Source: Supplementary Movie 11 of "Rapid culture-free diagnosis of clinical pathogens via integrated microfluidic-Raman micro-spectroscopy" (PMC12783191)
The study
The authors build a microfluidic device that first desalts a liquid sample and then passes it over electrodes carrying an AC voltage (dielectrophoresis, DEP), and test how different bacteria and yeasts behave in it before identifying them by single-cell Raman spectroscopy.

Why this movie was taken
It is one of a series testing different species in the DEP chip. Here the cells are the yeast Candida parapsilosis, a clinical isolate, stained with BactoView Live Red (fluorescent, shown in grey) and suspended in deionised water at about 5000 CFU/ml. The view is a single panel over the interdigitated electrode (IDT) array, seen as parallel vertical stripes; the electrodes are 20 µm wide. The flow is 200 µl/min in the Methods (the movie legend prints mL/min). The AC voltage (40 V; 100 kHz in the general setup) is on from 5 s to 125 s. The printed clock runs from 1 s to 130 s over 130 frames, about 1 s apart. No scale bar is visible; flow direction is not stated.

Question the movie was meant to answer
How do the cells behave over the electrode array before, during and after the voltage is applied?

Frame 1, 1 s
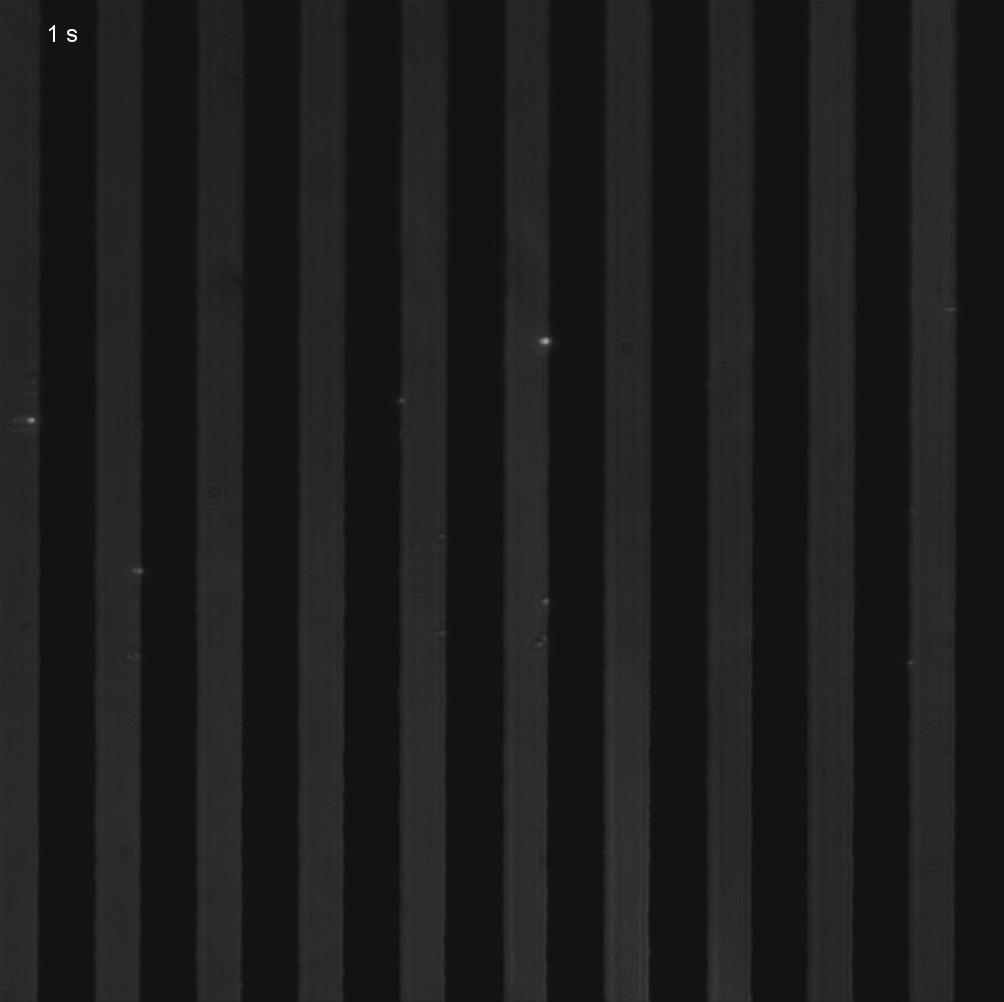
The system is a dilute suspension of Candida parapsilosis, a budding yeast with ovoid cells a few micrometres across, pumped over interdigitated electrodes. Each cell has a porous wall around a thin, insulating plasma membrane, which encloses ion-rich cytoplasm. BactoView Live Red enters cells and binds DNA, so its fluorescence locates yeast but does not by itself prove viability.

In deionised water, an intact cell at about 100 kHz should polarise more strongly than the medium, because its membrane holds ions in. Positive dielectrophoresis would then pull it toward the strongest field, at the electrode edges. The experiment asks whether that pull beats the drag of the flow, and whether cells let go when it stops. At the stated density and flow, only about 17 colony-forming units per second should enter the chip.

At 1 s the voltage is off and the array holds almost no cells: one bright spot and a few fainter ones, mostly along stripe edges, with the spaces between nearly empty. Since no field is acting, these are not evidence of capture in this run; they are probably yeast or debris left from earlier loading or stuck to the surface. One frame cannot show whether they are moving. They set the baseline for counting new arrivals.

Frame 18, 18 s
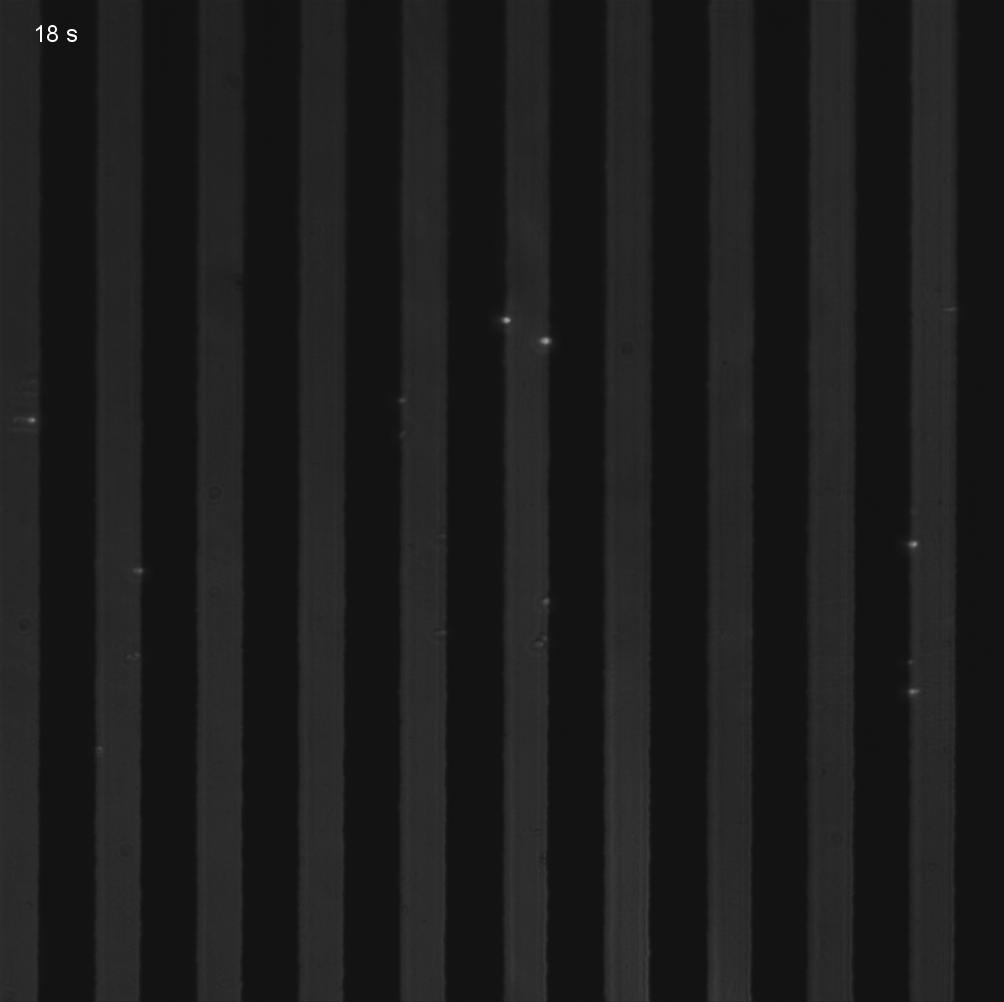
Once the field is on, Candida cells start to be caught from the flow and held at electrode edges, as expected for positive dielectrophoresis of intact yeast in deionised water. No new cell has settled by 5 s, but one bright cell is in place at 6 s, within about a second of switch-on; a second follows at 8 s and a third at 10 s. A much fainter particle, perhaps a poorly stained cell or debris, is at another edge by 11 s and shifts slightly along it. The three bright cells stay put, so at the edge the pull, perhaps helped by wall adhesion, resists the drag.

All four sit on the same-facing stripe edge, possibly because flow crosses the stripes and delivers cells to one side first, though four is too few to be sure. The spots present at 1 s have not moved, which supports their being stuck beforehand. About 200 colony-forming units should have entered the chip since switch-on, so these few captures are a small share of the supply. The rest may pass outside this view, be caught upstream or slip by unseen, so capture efficiency remains unknown. Release after 125 s will test whether the field is holding them.

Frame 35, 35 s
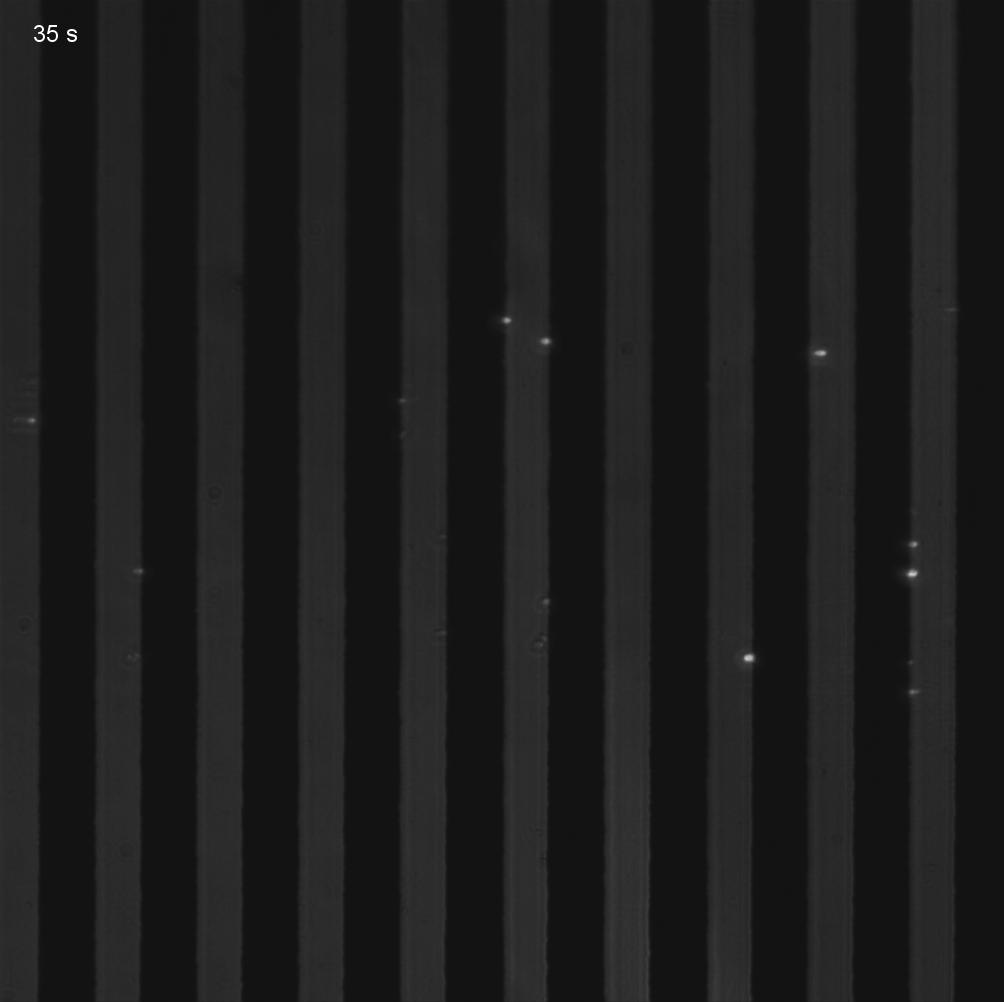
The field keeps capturing Candida cells and holding those already caught, as positive dielectrophoresis predicts. Three bright cells join the array: one at 20 s beside an earlier arrival, one at 22 s and one at 27 s, with no lasting bright arrival after that. Each stays where it lands against continuing flow. Saturation does not explain such sparse arrivals, because most of the edge length is still empty. Nor does dilution alone, since nearly 300 colony-forming units should enter the chip in this interval; most probably travel outside this view, are caught upstream or pass uncaught.

The cell caught at 22 s sits on the opposite-facing edge, so the earlier one-sided pattern is a bias at most. The cell caught at 27 s lies just inside an edge and looks elongated across the stripe; it may be a budding pair or an ovoid cell turned along the field, though this view cannot separate them.

Several held cells grow dimmer without moving, probably from photobleaching, so dimming alone does not show release or death. A faint speck on another edge has gone since 18 s, perhaps a weakly held particle.

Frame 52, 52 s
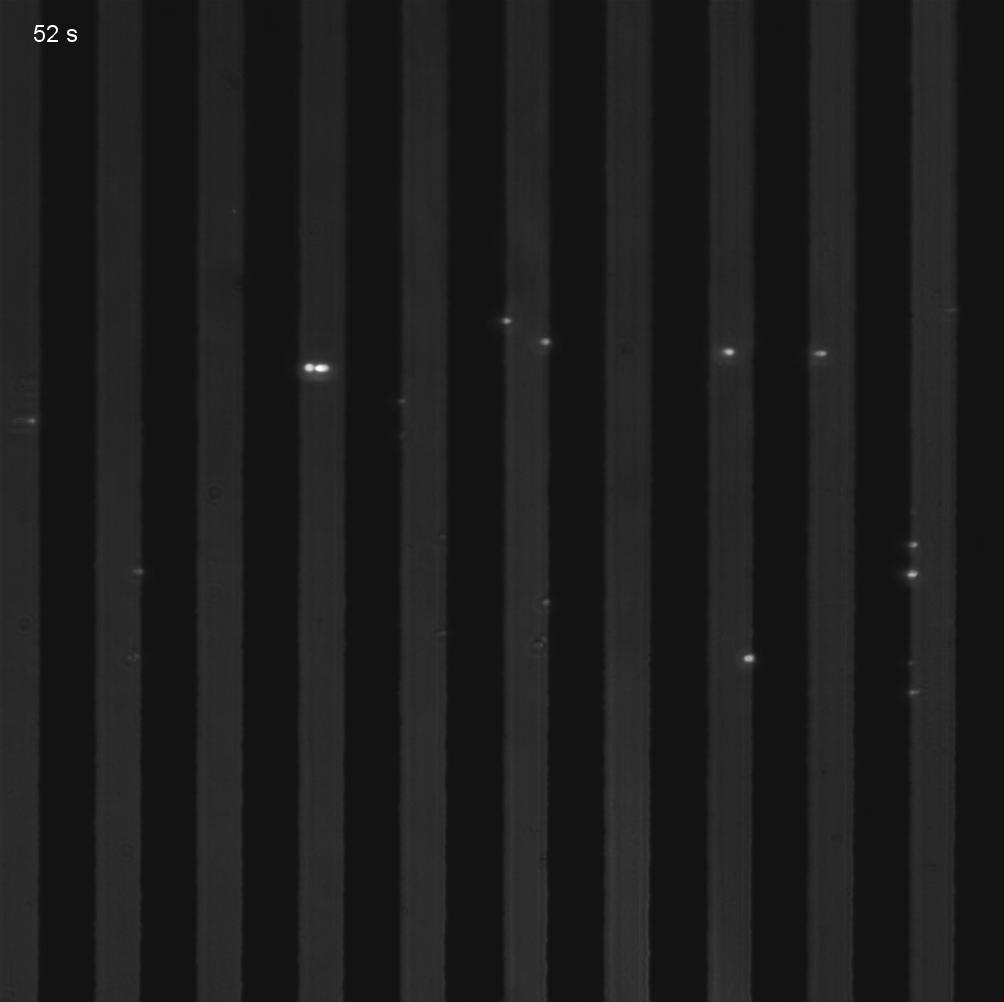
The field goes on capturing Candida cells, but a captured cell is not always locked where it lands. One cell arrives at 39 s at a stripe edge, holds there through 43 s, then at 44 s lies about half a stripe width inward, where it stays. If the bright stripes are the electrodes, AC electroosmosis, fluid driven from edge toward centre, may have carried it. On micrometre-scale electrodes that flow is usually strongest at a few kilohertz (PMC12412179), so it should be weak at 100 kHz, and flow drag is an alternative. The dielectrophoretic pull should be weaker there, so wall adhesion may help hold it.

A very bright cell reaches another stripe's opposite-facing edge at 46 s and sits alone through 48 s. At 49 s it is a touching doublet lying across the stripe and slightly inward, with more than twice the total fluorescence. A second cell has therefore probably joined it, as polarised cells attract end to end along field lines; a budding pair merely turning into alignment would not gain so much light.

No earlier bright capture lets go, though several keep dimming. A faint speck seen at another edge at 48 and 49 s is gone by 52 s, probably a weakly held particle or debris.

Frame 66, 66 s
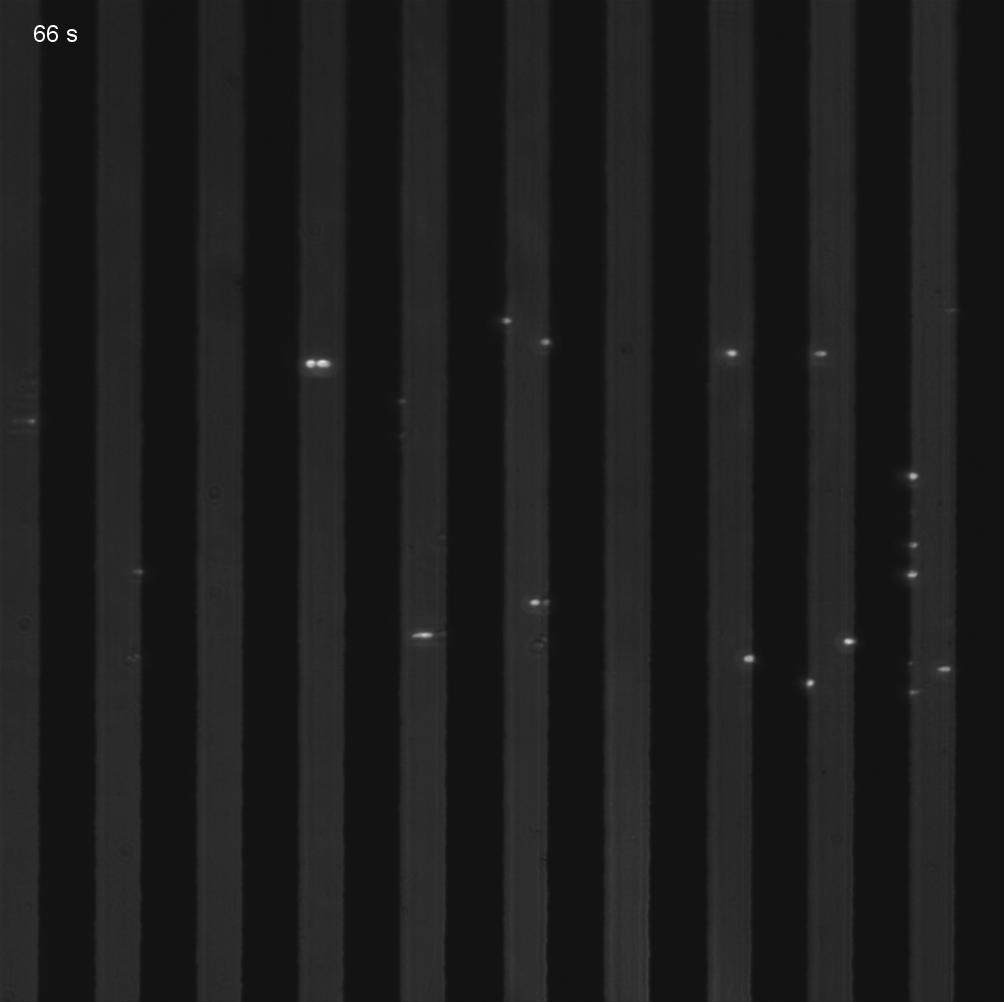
The field keeps catching Candida cells, and caught particles now seem to help decide where later cells settle. After no arrivals through 57 s, three bright objects appear by 59 s, two more by 61 s and one by 64 s, all still held at 66 s. This burst may be chance in a dilute suspension or uneven delivery by the pump.

The cell caught by 64 s lies beside a faint stuck spot, in line with it across the stripe. An elongated object, perhaps a budding pair, first sits near one edge, then by 61 s has moved along and into the stripe to line up with another faint spot near the opposite edge. Two such pairings suggest pearl-chaining: a polarised particle concentrates the field at its ends and attracts the next.

New cells occupy both facing edges, further weakening the one-sided pattern. The earlier doublet slides slightly as a unit by 66 s, so its hold is not rigid, but no bright cell is lost.

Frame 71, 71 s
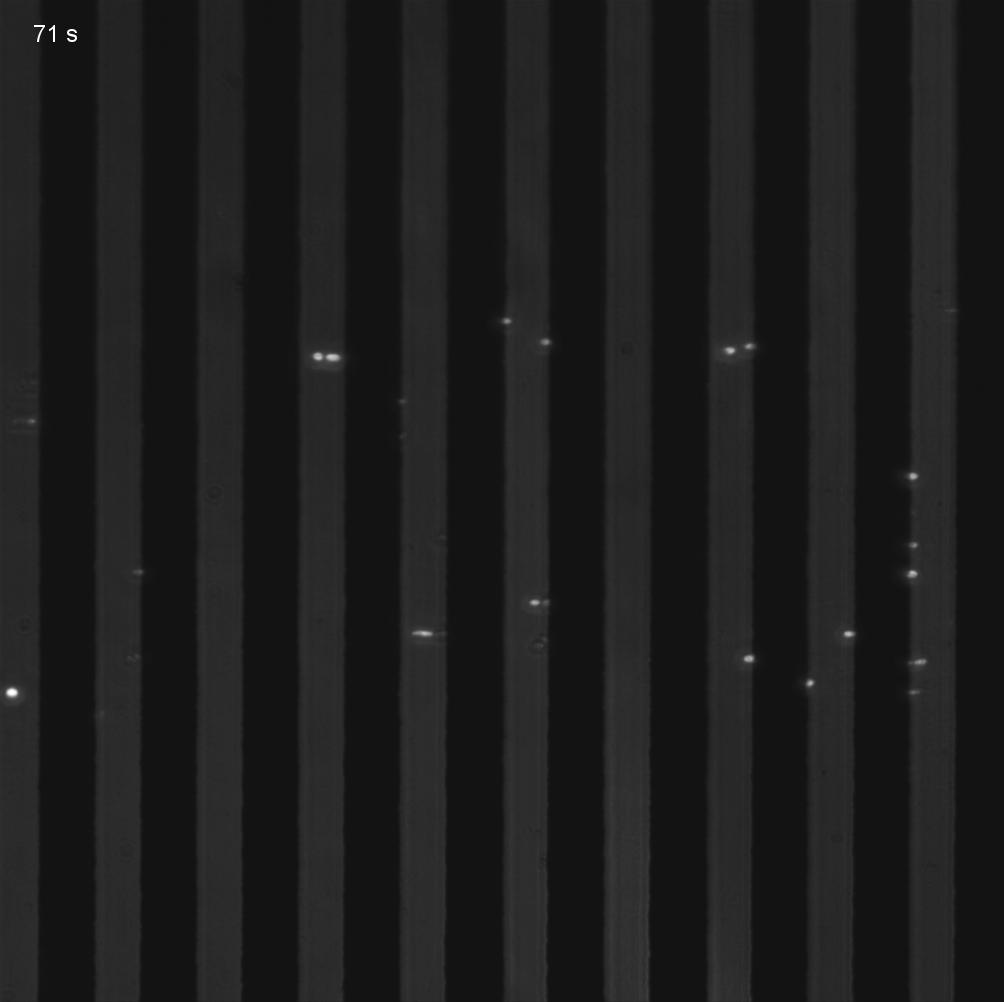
The field now rearranges Candida cells as well as capturing them. Between 70 and 71 s one cell leaves the interior of its stripe, and a similar cell appears across the gap at the next stripe's edge, beside a cell already held there. It is probably the same cell hopping, though release plus a fresh capture would look alike.

In the same second, another cell crosses its stripe to join a faint spot near the opposite edge, a third pairing that fits pearl-chaining. The doublet shifts the other way across its stripe and its two bodies look slightly farther apart, hinting at two cells rather than a budding pair.

These movers, like one that shifted by 67 s, share a small step in the same direction along the stripes. A brief flow disturbance may have loosened weakly held cells, letting local fields resettle them; most others stay fixed. One very bright new cell arrives by 69 s and creeps slightly along its stripe's width, so capture continues.

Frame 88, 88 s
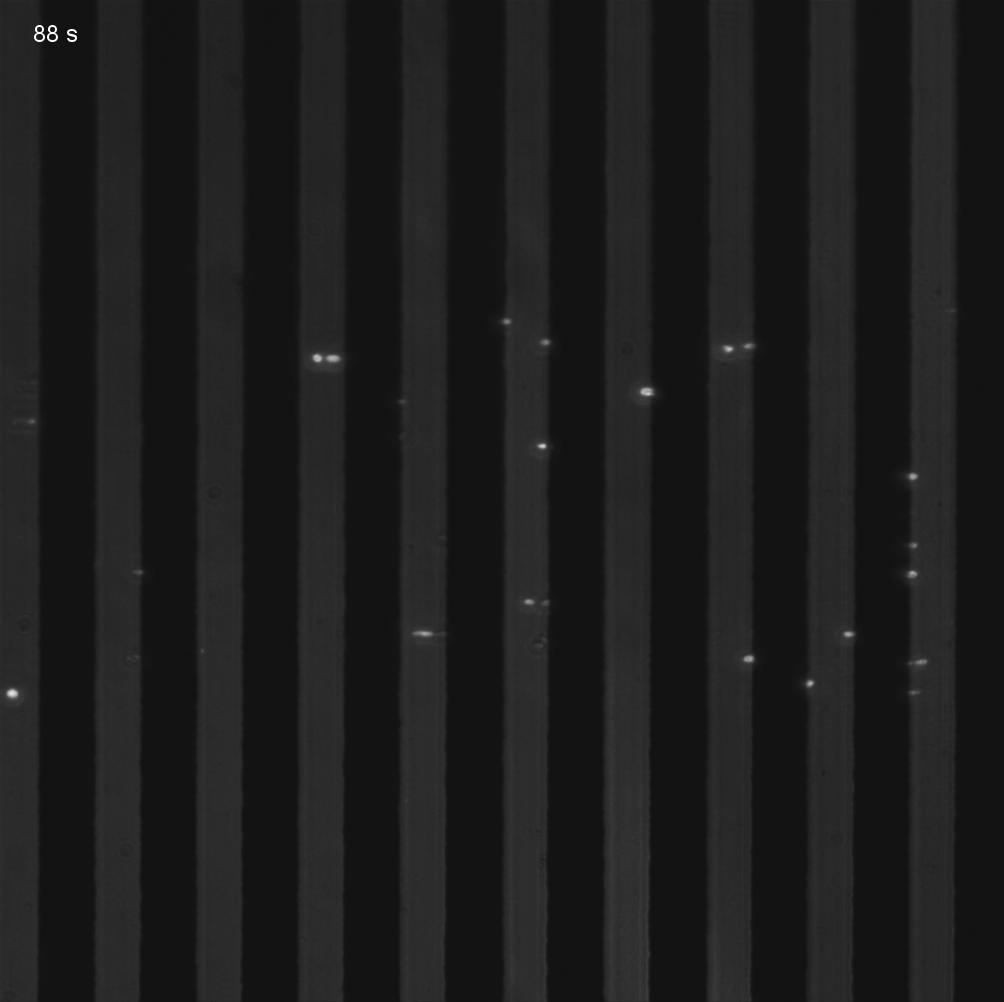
The field is still catching Candida cells, and an edge does not always hold a new arrival where it first appears. After no bright arrivals through 77 s, a very bright, slightly elongated cell, perhaps budding, is held at an empty stripe's edge at 78 s and stays there. A second cell appears at 82 s just inside that stripe's opposite edge. At 83 s it is gone, and a cell of nearly the same brightness sits across the gap on the neighbouring stripe's facing edge, still held at 88 s. It is probably the same cell, swept loose by flow and recaptured within a second. With nearly all other cells fixed, a general disturbance is not needed to explain this hop.

Between 77 and 79 s, the cell that had settled beside a faint spot by 64 s draws slightly inward, widening the gap. That weakens my pearl-chaining reading for this pair; electroosmotic drift or flow drag could be stronger than the attraction there. The cell that joined a different faint spot at 71 s stays beside it. No bright cell is clearly lost, so retention remains high.

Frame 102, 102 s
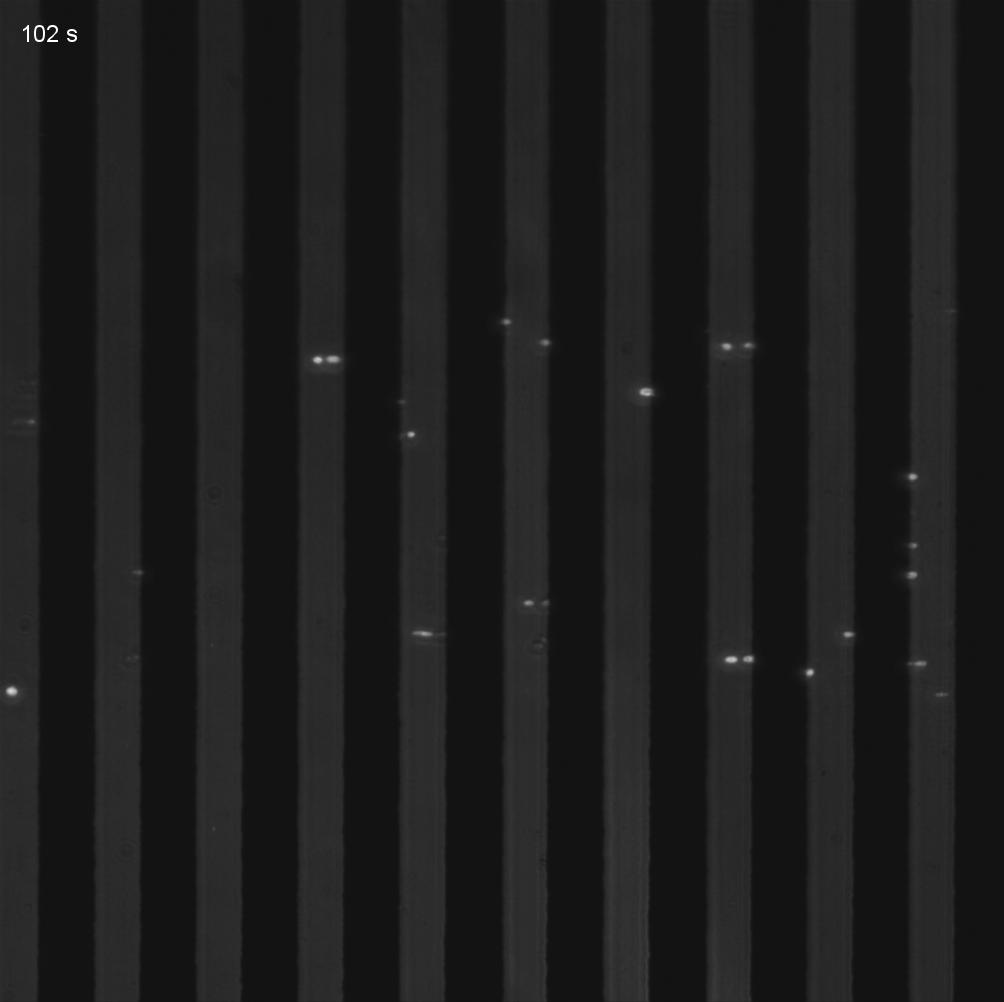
The field keeps Candida cells on the array, but one of them is being carried across it in steps. The cell recaptured at 83 s crosses most of its stripe at 89 s and pauses there through 93 s. At 94 s that site is empty and a similar cell sits across the gap at the near edge of the next stripe; by 95 s it has crossed that stripe to the far edge, where it is held through 102 s. Its brightness is similar throughout, so it is probably one cell moving in one direction, probably downstream, with drag repeatedly overcoming a weak hold before another edge recaptures it.

The only clear new bright capture, at 94 s, lies in line across the stripe with a held cell, a small gap between them. Elsewhere, a slightly skewed pair becomes level across its stripe. Both support dipole attraction, although the gap argues against a tight chain.

Another cell slips along its edge by 97 s. The third cell caught in this run, now dim, also leaves the edge it had held since 10 s: between 94 and 98 s it steps inward across more than half its stripe, opposite to the hopping cell. Flow drag along the hop direction cannot explain that, so electroosmosis or another local flow may contribute. Most others stay fixed, so weak holding appears specific to certain cells or sites.

